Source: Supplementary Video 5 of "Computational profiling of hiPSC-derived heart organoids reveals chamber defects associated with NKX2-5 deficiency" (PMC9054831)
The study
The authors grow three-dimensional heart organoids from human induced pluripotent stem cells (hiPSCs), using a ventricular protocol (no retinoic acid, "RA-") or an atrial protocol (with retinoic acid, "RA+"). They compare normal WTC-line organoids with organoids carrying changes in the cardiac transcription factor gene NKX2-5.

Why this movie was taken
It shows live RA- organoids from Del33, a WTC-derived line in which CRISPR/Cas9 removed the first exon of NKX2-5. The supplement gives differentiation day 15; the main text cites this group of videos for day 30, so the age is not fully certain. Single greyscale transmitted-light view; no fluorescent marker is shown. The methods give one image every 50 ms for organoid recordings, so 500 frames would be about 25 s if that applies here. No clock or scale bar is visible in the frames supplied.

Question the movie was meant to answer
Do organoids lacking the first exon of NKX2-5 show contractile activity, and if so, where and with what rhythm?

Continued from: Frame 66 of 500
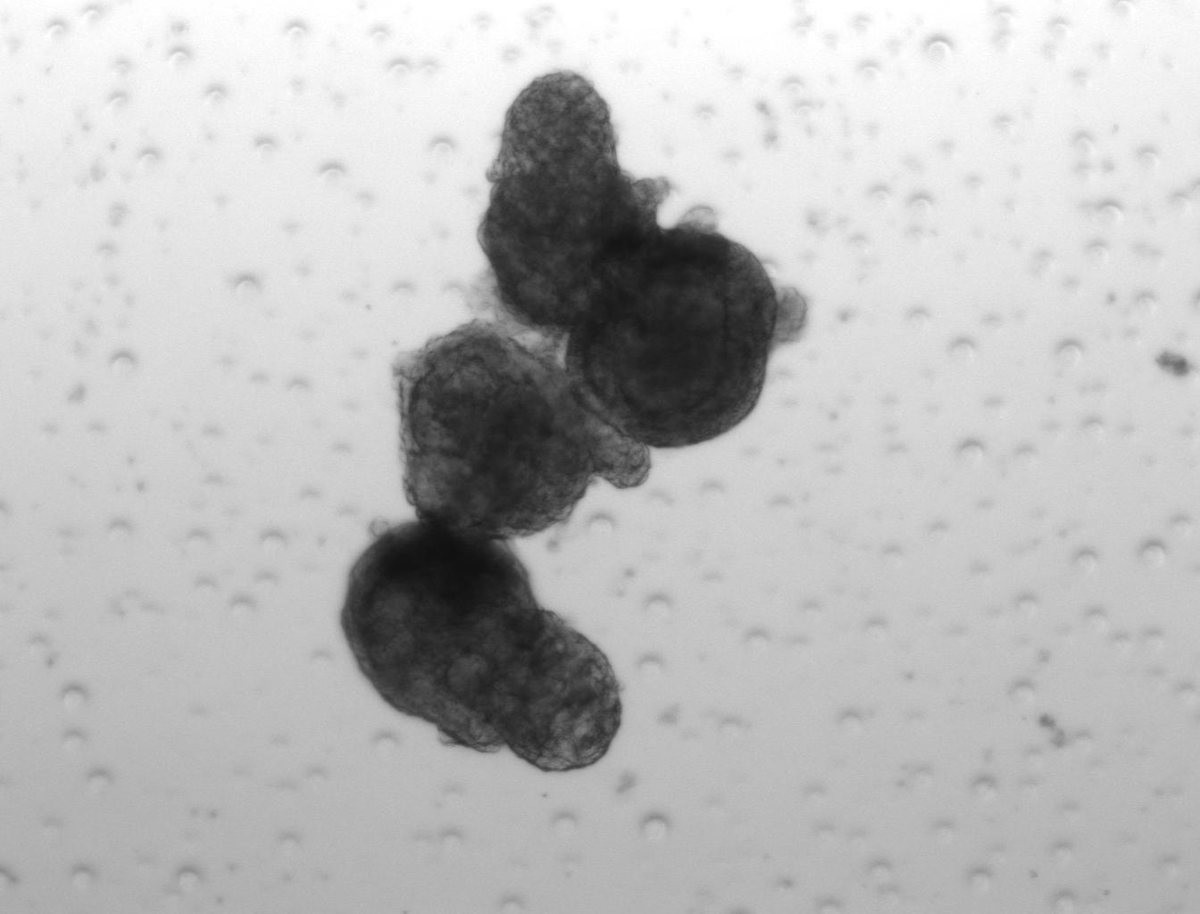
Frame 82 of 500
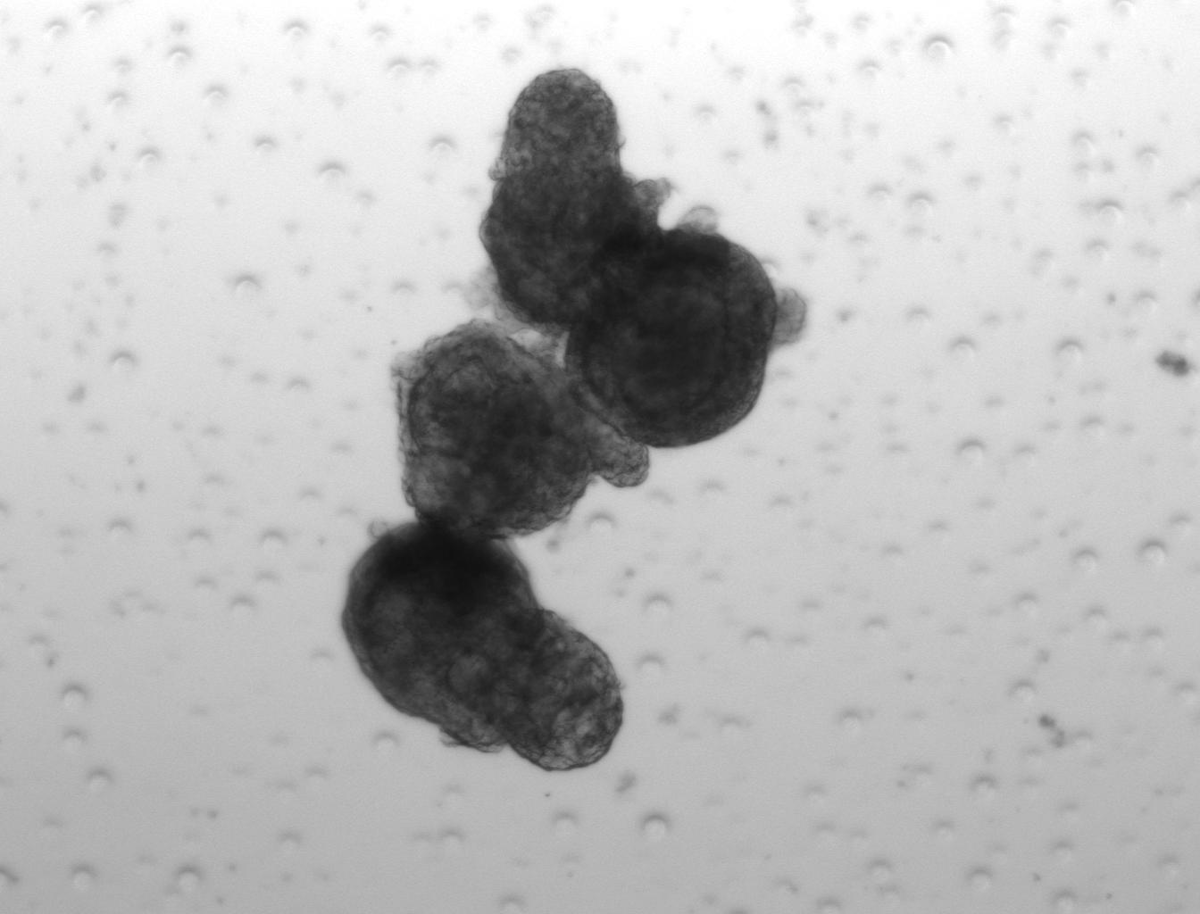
The elongated organoid relaxes from its second beat, so this Del33 muscle again returns to its longer, wider resting shape. Its narrowing is almost gone by frame 72, but the lobe stays swung away from the bud until about frames 78-80. The delay comes from the rocking that began at frame 66: the rounded and elongated organoids turn together, peak at frames 67-68 and recover over about half a second. The opposite flank moves the same way, which fits a bend of the whole unit added to the lobe's own shortening. Calcium removal and elastic recoil probably drive both recoveries.

Two other parts of the chain are active. The outer bud of the rounded organoid twitches again from frame 68, about 30 frames after its last twitch, and relaxes by about frame 79. At frames 81-82 the middle organoid deforms briefly and the far organoid rocks in the opposite sense to the earlier swing, while the lobe is at rest. Several regions therefore seem to have their own triggers.

No third lobe beat appears. Frame 82 is only 22 frames, or 1.1 s, after the second onset, so this pause is expected. If the rhythm is regular, the next contraction should begin near frame 107.

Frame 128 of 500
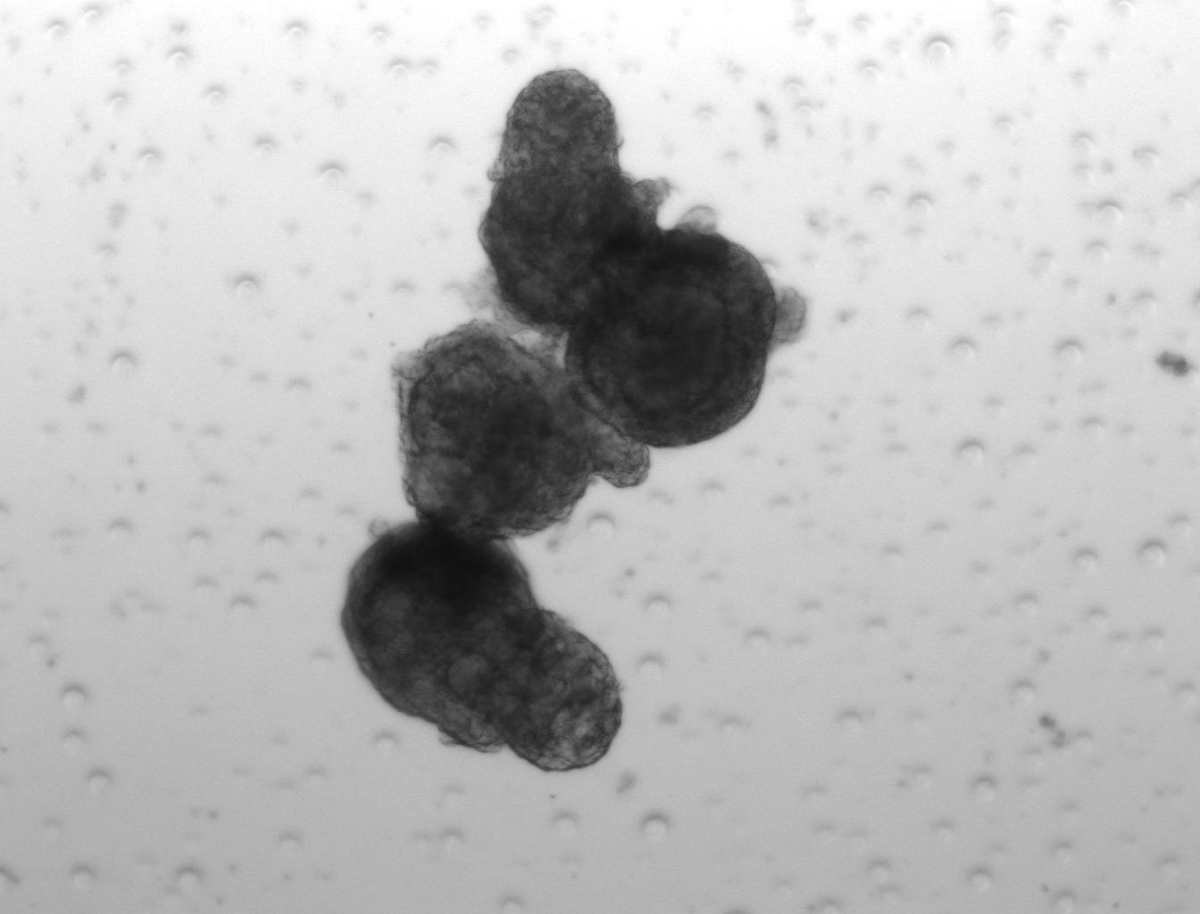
The elongated organoid beats a third time, on schedule. Its free lobe starts to draw in at frame 107, is about 7% narrower at frame 109 and has mostly widened by frame 115. The two intervals so far are both 47 frames, or 2.35 s at 50 ms per frame, so the rhythm looks steady and one pacemaker-like focus probably drives it.

The rocking of the rounded and elongated organoids follows at frame 118, 11 frames after the lobe's onset, again with deformation of the middle organoid's small bud. It carries the lobe away from the bud a second time without narrowing it much. The lobe is still slightly displaced at frame 128 because this swing is recovering.

The far organoid's outer lobe contracts at frame 83, just as the brief middle-organoid movement ends, and relaxes over about 0.5 s. The elongated lobe is resting then, so this is the far tissue's own beat, about 69 frames after its last. The outer bud of the rounded organoid twitches at frame 104. The organoids are thus active on different schedules despite touching, which argues against strong coupling across the seams.

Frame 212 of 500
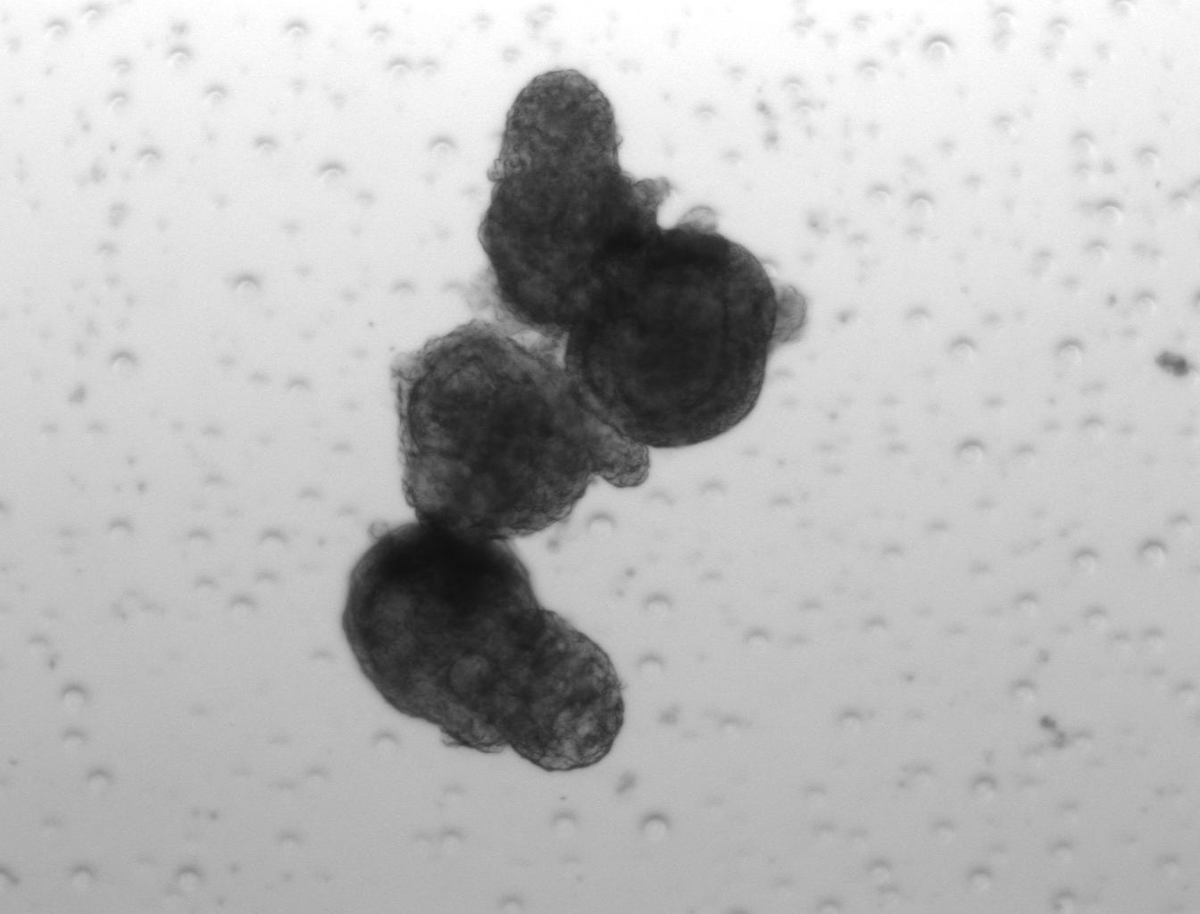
The elongated organoid beats twice more and keeps its rhythm. Its free lobe draws in from frame 156 and again from frame 204, after intervals of 49 and 48 frames, so the average stays near 48 frames: 2.4 s, or 25 beats per minute at 50 ms per frame. The lobe rests from about frame 182 to 203, peaks near frames 205-206 and is partly recovered at frame 212. Fast shortening then slower relaxation matches the earlier beats, and the steadiness suggests one stable pacemaker-like focus.

Between these beats, at about frame 168, the rounded and elongated organoids rock again, 12 frames after the lobe's onset and about 50 after the previous swing. It has now followed the last three such beats by 6-12 frames. A delayed signal from the lobe could produce this, as could two rhythms of similar period.

The other regions keep separate schedules. The far organoid's outer lobe contracts at frame 166, 83 frames after its last beat. The outer bud of the rounded organoid twitches at frames 142, 184 and 212, and the middle organoid deforms briefly at frame 211, with the far organoid rocking. Del33 tissue therefore beats in several places, and only the elongated lobe is close to clock-like.

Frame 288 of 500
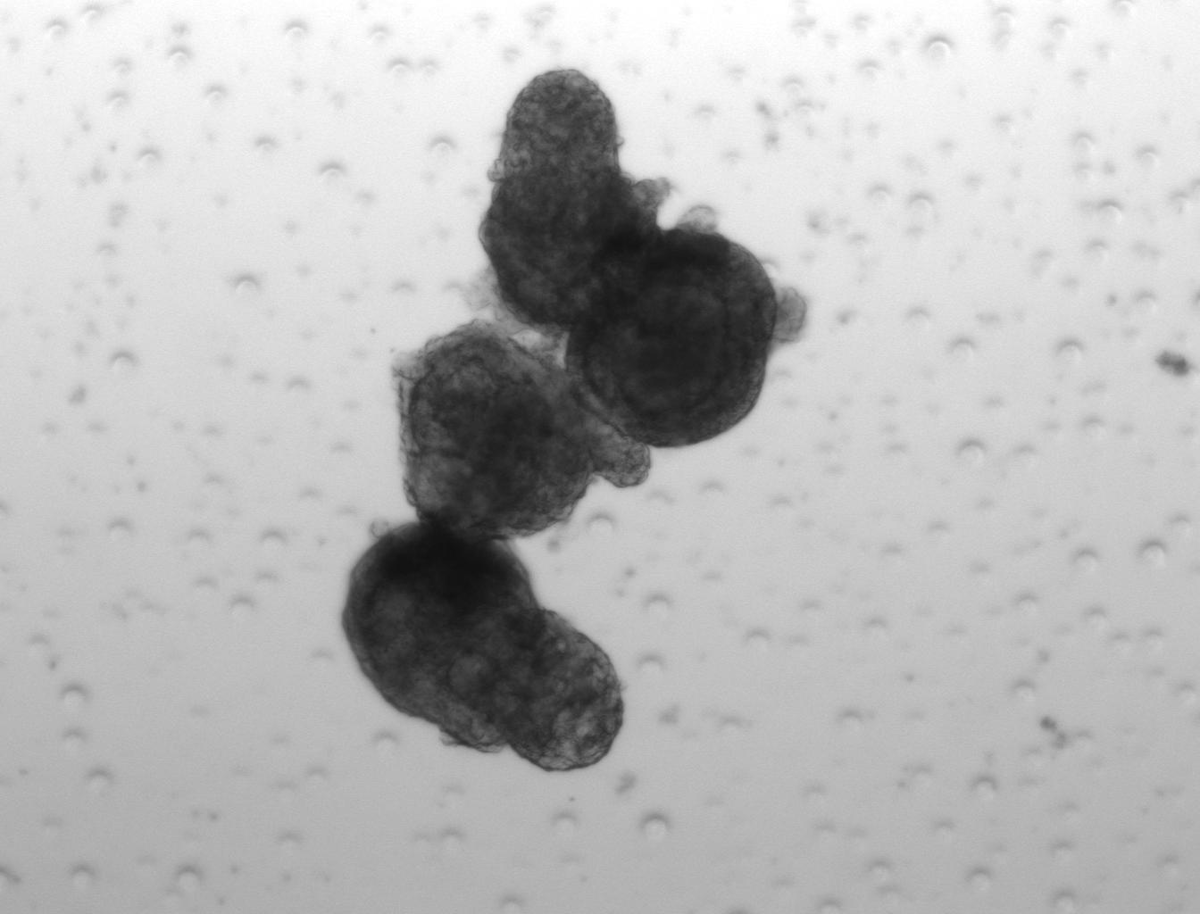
The elongated organoid beats once more on schedule, which strengthens the case for a steady pacemaker-like focus in this Del33 tissue. Its free lobe draws in from frame 250, 46 frames after the previous onset, is about 6% narrower at frame 252 and is back at rest by about frame 268. Five cycles since the first beat average 47-48 frames, roughly 2.4 s or 25 beats per minute at 50 ms per frame.

At frame 278, with the lobe at rest, the rounded and elongated organoids rock again. The lobe swings by about 2.5% of its width but narrows by less than 1%, and the middle organoid's small bud deforms while the far organoid shifts. Seen apart from a lobe beat, this is clearly a second contraction and not late relaxation. It comes 28 frames after the lobe's onset, whereas the preceding swing, at frame 215, came 11 after, so it is not tightly locked to the lobe. The lobe's slight displacement at frame 288 is the recovery from it.

The far organoid's outer lobe contracts at frame 230, and the outer bud of the rounded organoid twitches at frame 251. Four regions thus moved here in a loose sequence. The lobe's next contraction is due near frame 297.

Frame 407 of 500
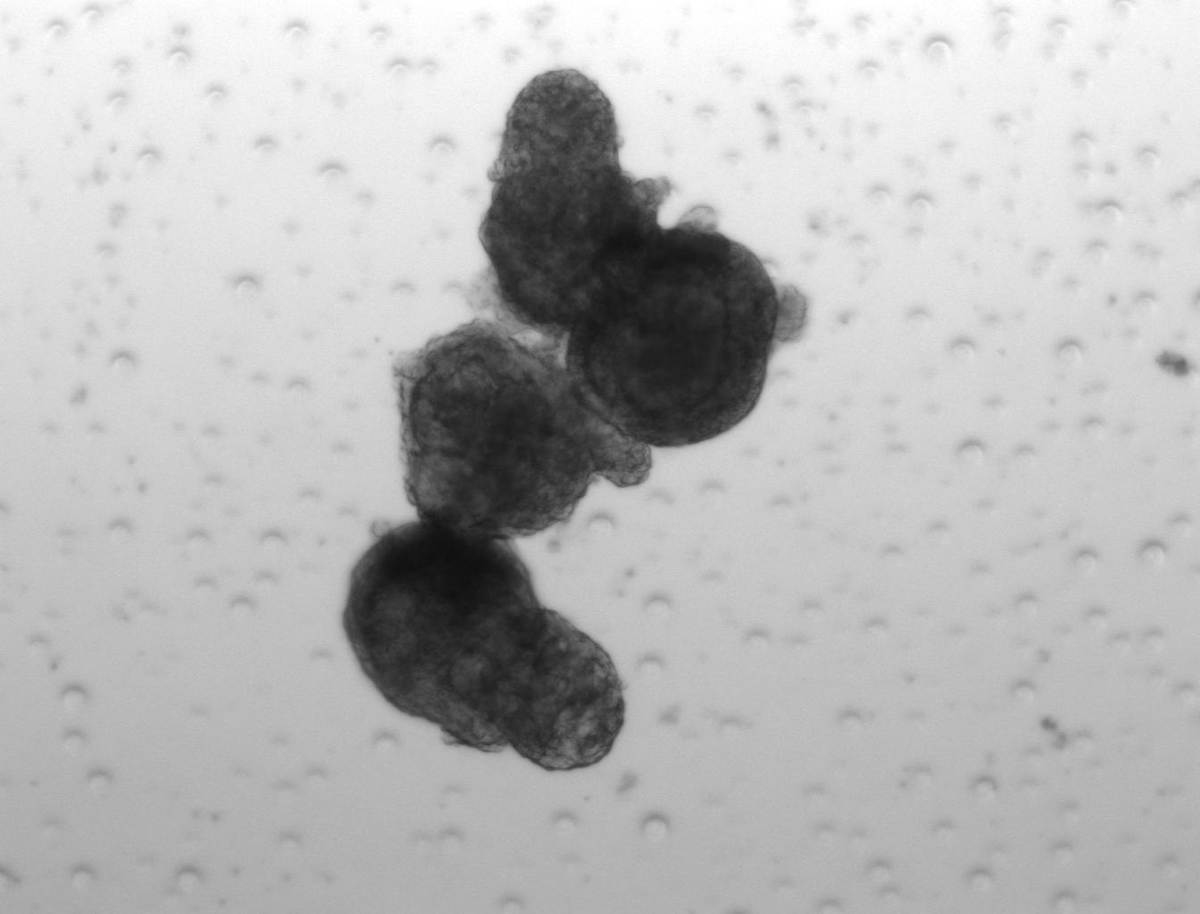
The elongated organoid keeps its rhythm through three more beats, beginning at frames 296, 343 and 393. Intervals of 46, 47 and 50 frames keep the average at 47-48, about 2.4 s or 25 beats per minute at 50 ms per frame. Each time the free lobe narrows by about 7% and bends away from the bud.

The rocking near the middle organoid's small bud follows the second and third of these beats by only 5 frames, at frames 348 and 398, but is absent after the first. It then overlaps the lobe's relaxation and holds the lobe aside until about frame 406. By frame 407 the lobe has regained its width but has not quite swung back. Following most beats at a varying delay and missing one resembles weak, intermittent conduction, but two independent rhythms could also drift in and out of step.

The far organoid's outer lobe contracts at frames 313 and 395, and the middle organoid deforms briefly at frame 319, so these organoids are not quiet. The outer bud of the rounded organoid twitches at frames 289, 326, 370 and 398. Repeated beating leaves no visible lasting shortening of the elongated lobe, which fits calcium being cleared each cycle, probably through SERCA and sodium-calcium exchange.

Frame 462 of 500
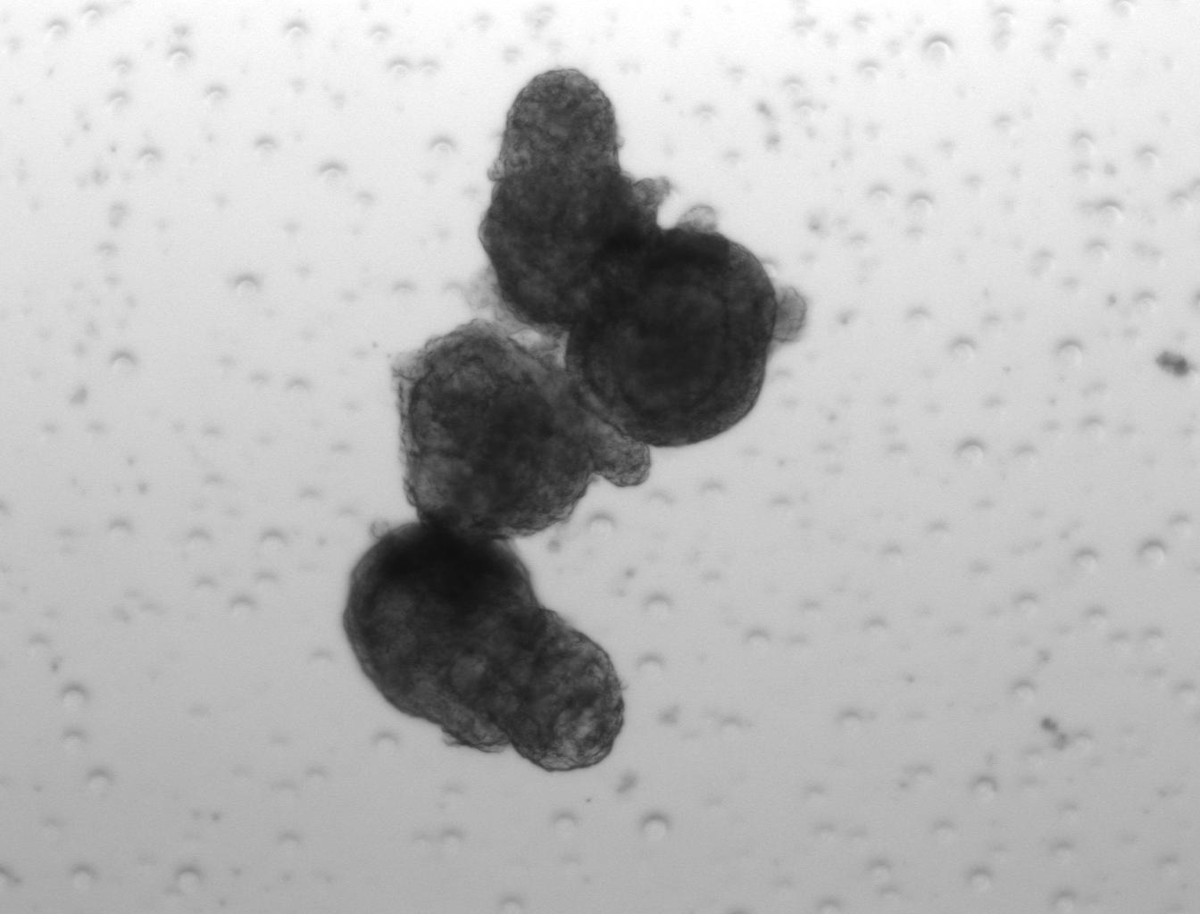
The elongated organoid beats again on schedule and returns almost to its relaxed shape, with no sign that repeated beating has left it shortened. Its free lobe draws in from frame 441, 48 frames after the previous onset, and has regained most of its width by frame 450. The rounded and elongated organoids then rock at frame 451, 10 frames after the lobe's onset, and the lobe is still swinging back at frame 462. The rhythm of roughly 25 beats per minute at 50 ms per frame holds; the next onset should come near frame 488.

The rest of the chain is active as well. The middle organoid deforms briefly at frame 433, while the far organoid rocks; such events have been about 110-130 frames apart. The outer bud of the rounded organoid twitches at frame 436, and the far organoid's outer lobe contracts at frame 460, about 65 frames after its last beat. All five movements fall within about 30 frames here, yet their order differs from earlier cycles, which suits separate triggers better than one wave passing along the chain.

Without WTC organoids of the same age recorded alongside, neither the slow rate nor this lack of synchrony can be attributed to the NKX2-5 deletion.

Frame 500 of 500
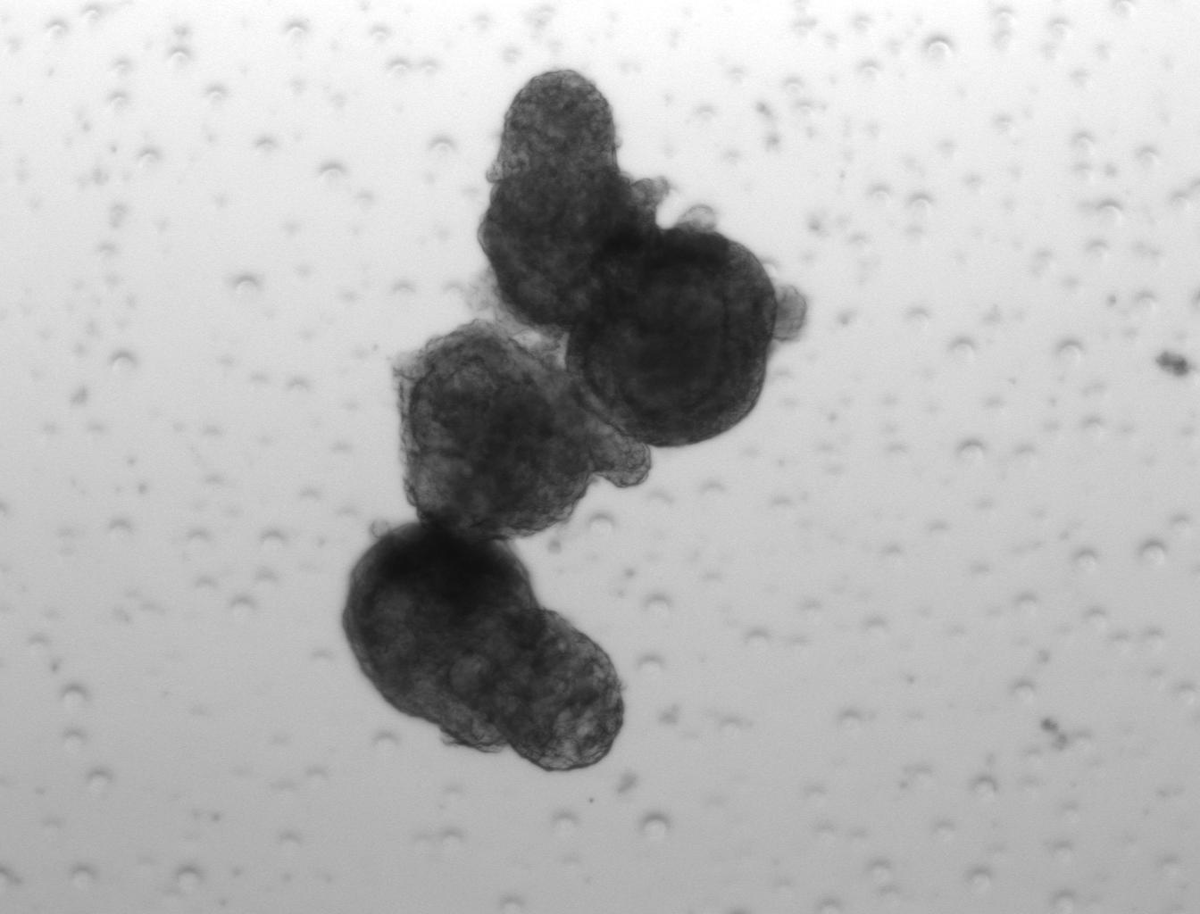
The elongated organoid contracts again before the recording ends, so this Del33 tissue is still beating spontaneously. Its free lobe draws in from frame 488, 47 frames after the previous onset and as predicted, and is about 7% narrower at frame 489. It is still relaxing at frame 494. Ten cycles since the first beat average 47.5 frames and all fall between 46 and 50: about 2.4 s or 25 beats per minute at 50 ms per frame, with little variation for a pacemaker-like focus.

Frame 500 does not show a new lobe beat. The rounded and elongated organoids rock from frame 497, 9 frames after the lobe's onset, and this carries the flank away from the bud again before the lobe has fully recovered. The lobe itself is only 1-2% narrow by then. The middle organoid's small bud deforms at the same time, as in the earlier swings.

The outer bud of the rounded organoid twitches at frame 473, and the far organoid's outer lobe, which last contracted at frame 460, relaxes and then stays at rest. Contraction therefore survives this deletion in several parts of the chain, but the parts do not share one rhythm.

